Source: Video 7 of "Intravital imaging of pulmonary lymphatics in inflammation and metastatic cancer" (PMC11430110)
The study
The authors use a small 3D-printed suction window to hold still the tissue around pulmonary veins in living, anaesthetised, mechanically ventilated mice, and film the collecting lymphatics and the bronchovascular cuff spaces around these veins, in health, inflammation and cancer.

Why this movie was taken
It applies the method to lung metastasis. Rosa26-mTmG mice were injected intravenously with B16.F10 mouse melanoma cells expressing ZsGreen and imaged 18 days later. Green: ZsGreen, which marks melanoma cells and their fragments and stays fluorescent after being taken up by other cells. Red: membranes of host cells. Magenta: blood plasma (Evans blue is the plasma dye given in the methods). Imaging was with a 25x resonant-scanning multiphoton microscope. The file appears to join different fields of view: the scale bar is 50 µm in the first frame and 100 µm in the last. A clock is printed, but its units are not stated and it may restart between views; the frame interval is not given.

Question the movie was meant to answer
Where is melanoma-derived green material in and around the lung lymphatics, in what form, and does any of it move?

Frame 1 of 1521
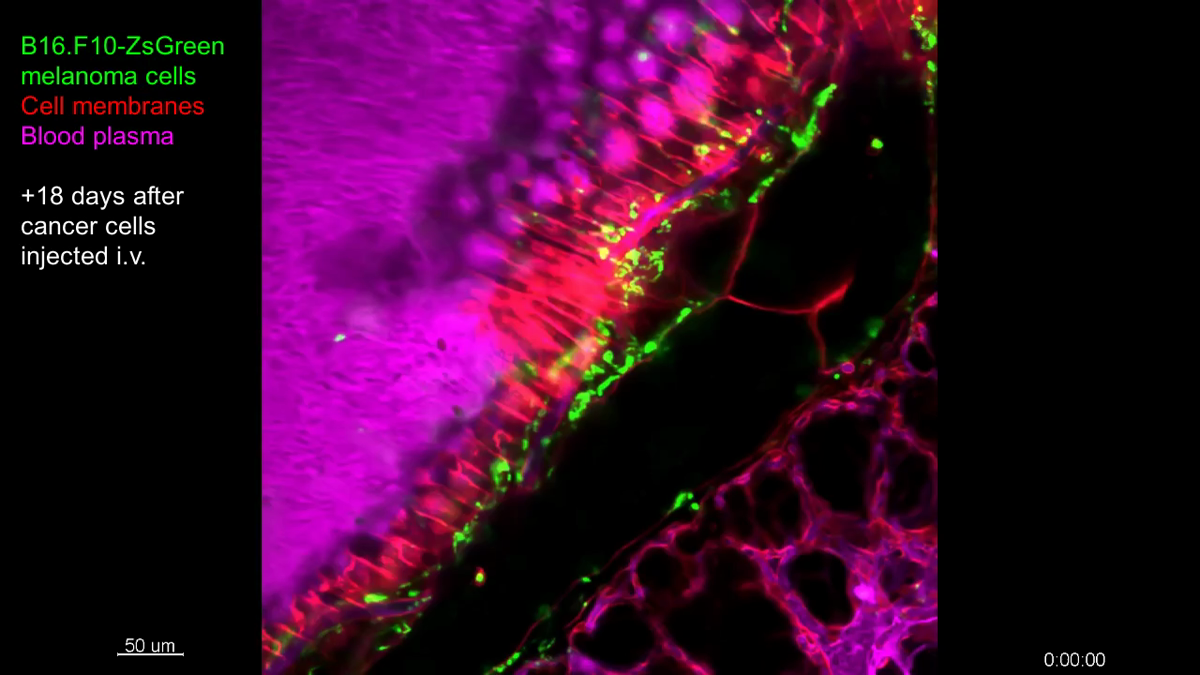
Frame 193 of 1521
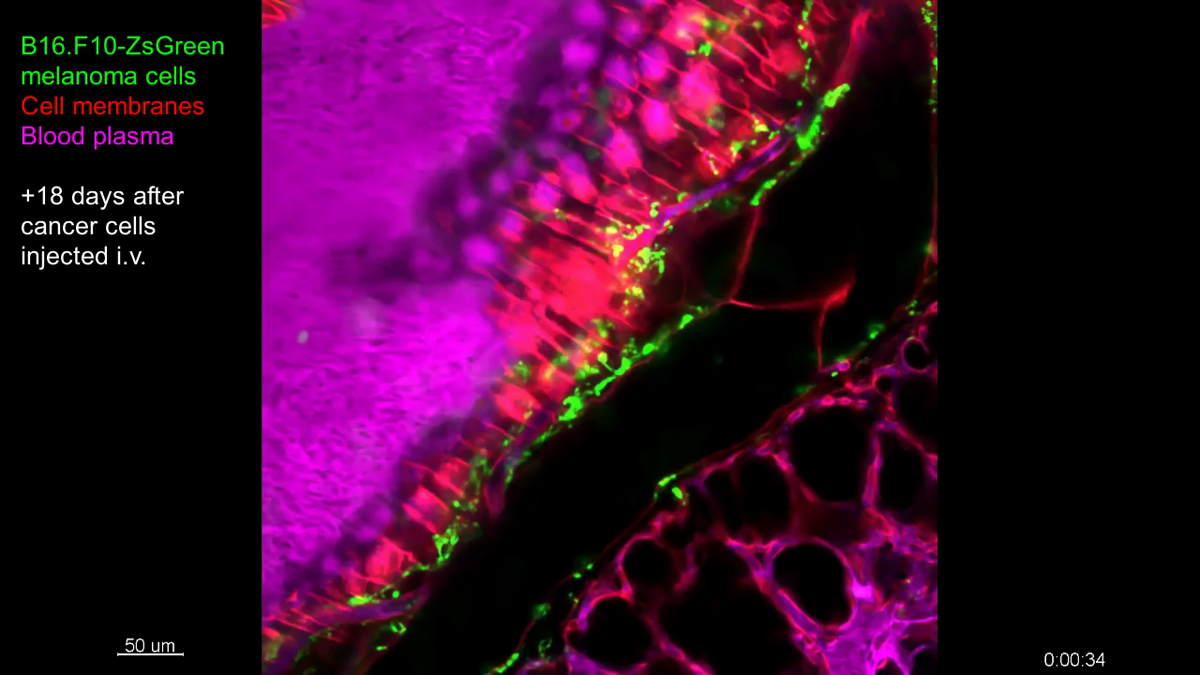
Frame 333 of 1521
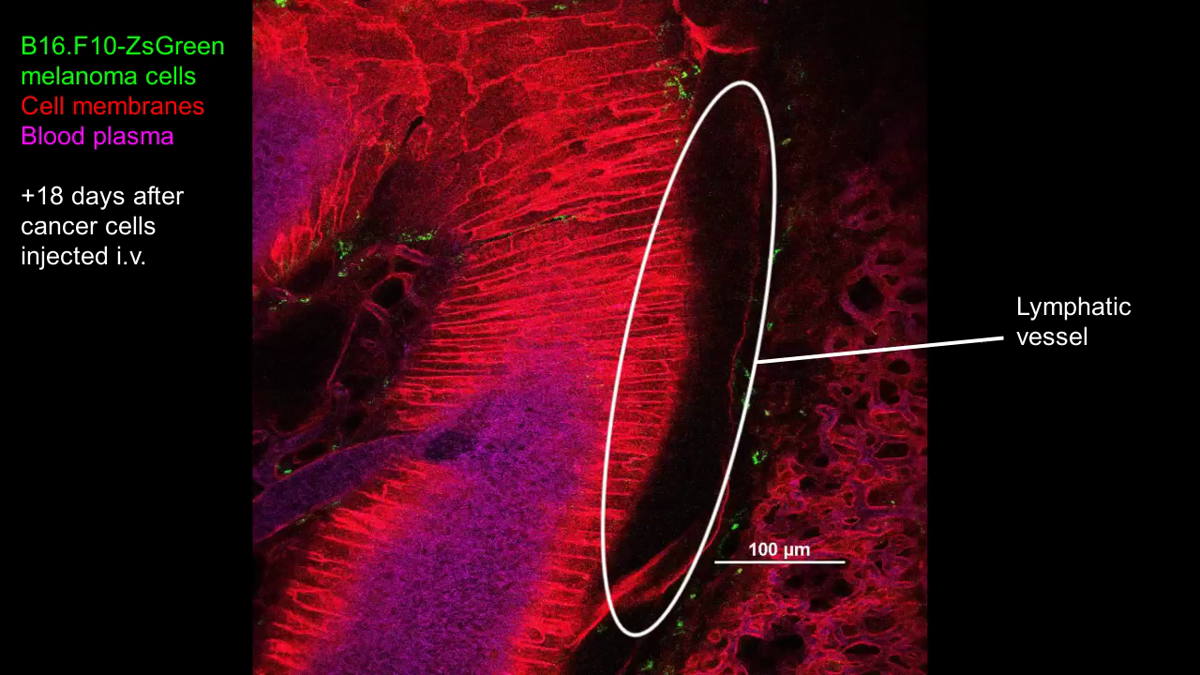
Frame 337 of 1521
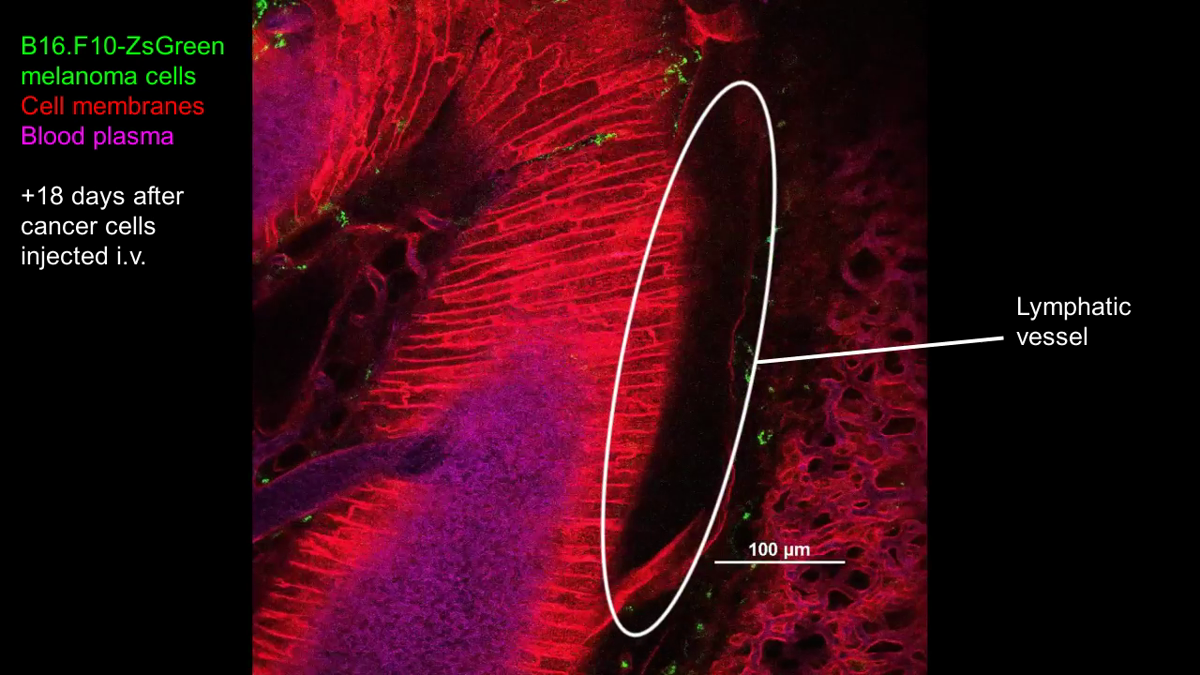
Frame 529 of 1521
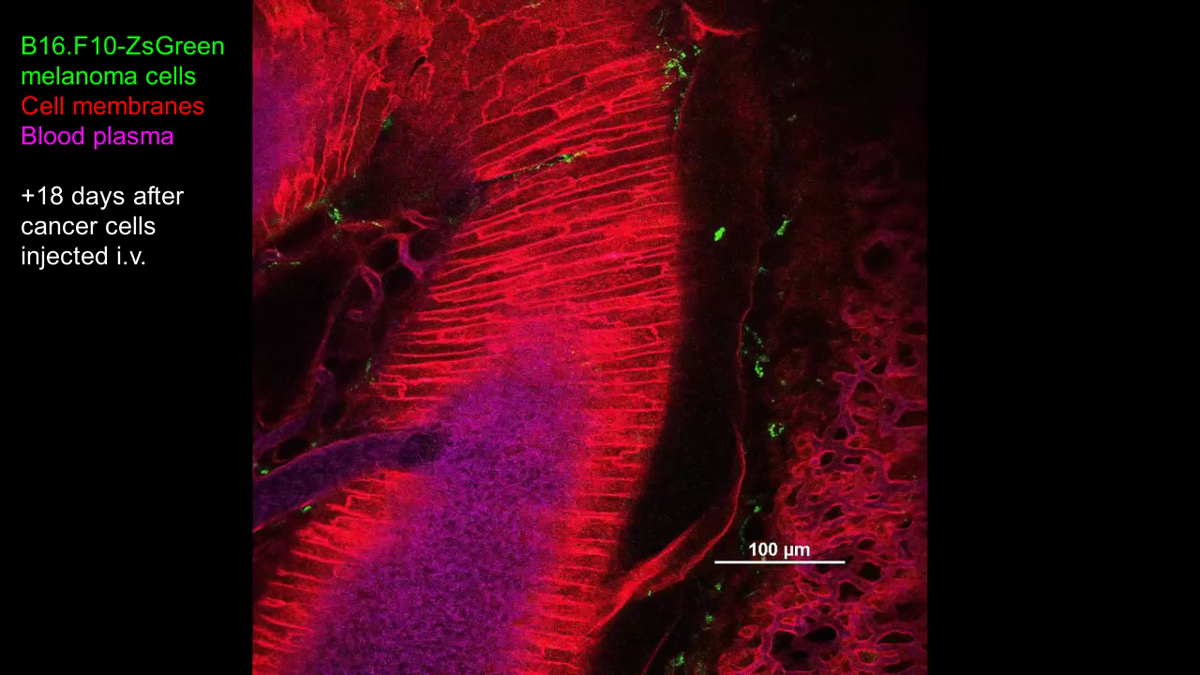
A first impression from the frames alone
Brief bright bodies in pulmonary venous blood that may be circulating melanoma material. In several sampled frames (1, 131, 174 and 261, most clearly 305) the venous plasma holds a small pale or ZsGreen-tinted body that stands out from the plasma and is gone in the next sample. Blood in a large pulmonary vein moves fast, so one-frame appearances are expected. The notes followed only lymph cargo. If these bodies are ZsGreen-positive, melanoma cells or fragments leave this lung by venous blood, toward the left heart, at the same time as by lymph. The bodies are seen; their identity is inference, and leukocytes, autofluorescence or noise are real alternatives.

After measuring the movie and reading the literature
Green bodies linger in a lung vein
In one view of one tumour-bearing mouse, green bodies really are seen over the blood of a lung vein, but two of them stay in place and sway with breathing and one drifts slowly, so most sightings are not free passers-by; whether they are tumour cells, debris or carrier cells was not tested.

What cannot be settled comes first: there is no tumour-free green control, raw channel, z-stack or host marker, so origin and exact location of these bodies are untested. All counts come from one view of one mouse, and a second vein view had no bright body in 324 frames although 130 of 130 injected spots were found.

The first reader saw small pale bodies in pulmonary venous plasma that vanished by the next sampled frame, and suggested melanoma material leaving in blood. The bodies are real; their brevity mostly comes from sparse sampling. With every decoded frame, a roughly 7 µm body, R1, is present in 92 of 110. It slides along one short line with an unchanged mean position. Its sampled period, 20.2 frames, is that of neighbouring alveoli and vein-wall region, and it moves with them (r 0.50 and 0.77 in size). The paper ventilates at 125 breaths/min; if the clock is in seconds, aliasing of about 129 breaths/min would give this period (my arithmetic). R3, the striking body at frame 305, recurs at one place in 17 of 36 frames after first being detected at 223. R2 was linked by hand in 22 of 32 frames and drifts along the vein at about 14 µm/s on the same clock assumption. About 11 single-frame peaks remain, five of them weak; none could be followed.

R1 rises 83-141 grey levels in green with none in red or far-red, and reaches lymph-cargo brightness. This favours ZsGreen over broad autofluorescence. It does not separate tumour cell, fragment and carrier leukocyte, because membrane red could be lost over bright plasma.

Several measurements go against the wall reading. R1 swings about 90 px where the near-wall region moves 13. It casts no plasma shadow; labelled neutrophils in Video 1 average little shadow too, but about half do dip. R1 and R3 visibility is uncorrelated (0.12), and R2's sway does not match R1 at zero lag (0.12); the better match at one sample is post hoc. A body just outside the lumen remains possible. Video 1 also shows that ordinary host cells linger in a vein in this way.

The paper's text and Fig. 5 report lymph, cuff and lymphatic tumour, not vein blood, and so do the passages read of the published version. The nearest opened paper counts tumour cells in human pulmonary venous blood at surgery.

Verdict: green bodies confirmed, 'brief' wrong for the three tracked bodies, melanoma origin likely but untested, export toward the left heart not shown.

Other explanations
1. Freely circulating melanoma material (first reading): against for R1 and R3 (92/110 and 17/36 frames in place) and for R2 (22/32, slow). Untested for about 11 single-frame peaks; about 0.4 that at least one is free and ZsGreen-positive.
2. Host leukocyte carrying melanoma material, adherent or rolling: 0.4 for at least one of R1-R3. For: cell size, Video 1 neutrophils persist alike, about two-thirds of intralymphatic leukocytes carry melanoma material. Against: no red excess at R1 (R-B -1.7, n=58); weak, since dim membrane red over bright plasma could be lost and the merge rule is unknown.
3. Naked melanoma cell or fragment: 0.4 for at least one. For: pure green. Same weak channel test.
4. Extravascular body on or behind the vein wall: 0.3. Explains no plasma shadow (R1 dB -1.5) and the sway; harder for R2's 250 px drift.
5. Autofluorescent cell or debris: 0.2. Against: no red or far-red rise. No tumour-free control.
6. Noise, compression or splice: under 0.03; bodies persist and keep their size.

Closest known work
Nearest opened: PMC5993733 (keyword passages). Human pulmonary venous blood during metastasectomy for colorectal lung metastases held 41 tumour cells against 6 in peripheral blood (p=0.09, not significant). Same: tumour material in the vein draining lung metastases. Differs: human, sampled at surgery, no imaging. Left as new: live view of green-marked bodies lingering in a large pulmonary vein at day 18, n = 3 bodies, 1 view.
PMC11837973 (keyword passages): published version of this study; lymph and cuff only.
PMC7933415 (keyword passages): MSCs in lung vessels are retained by physical obstruction without rolling; rolling cells cited at about 5 µm/s. Different cell and small vessels.
PMC5503943 (not opened, a check abstract): tumour cells in pulmonary venous blood in primary lung cancer.
PMC5333841 (not opened, a check abstract): acute arrest of i.v. B16-D5 cells in mouse lung vessels.
Headley 2016, cited by the source, was not found by search and so not compared.

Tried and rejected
First blob detector gave no output; rewritten in checks. Red leukocytes as a plasma-exclusion control: 32 peaks, some of them green bodies, mean dB only -4.3±6.9, not usable. R1/R3 joint visibility r 0.12: no support. R2 against R1 at zero lag r 0.12, 47% of shifts as high: no support; the lag-one value of 0.76 is post hoc. Video 1 shadow control is split about half and half. Videos 2 and media-3, -4, -6 show little or no green above red (maximum 38), so they are not negative controls.

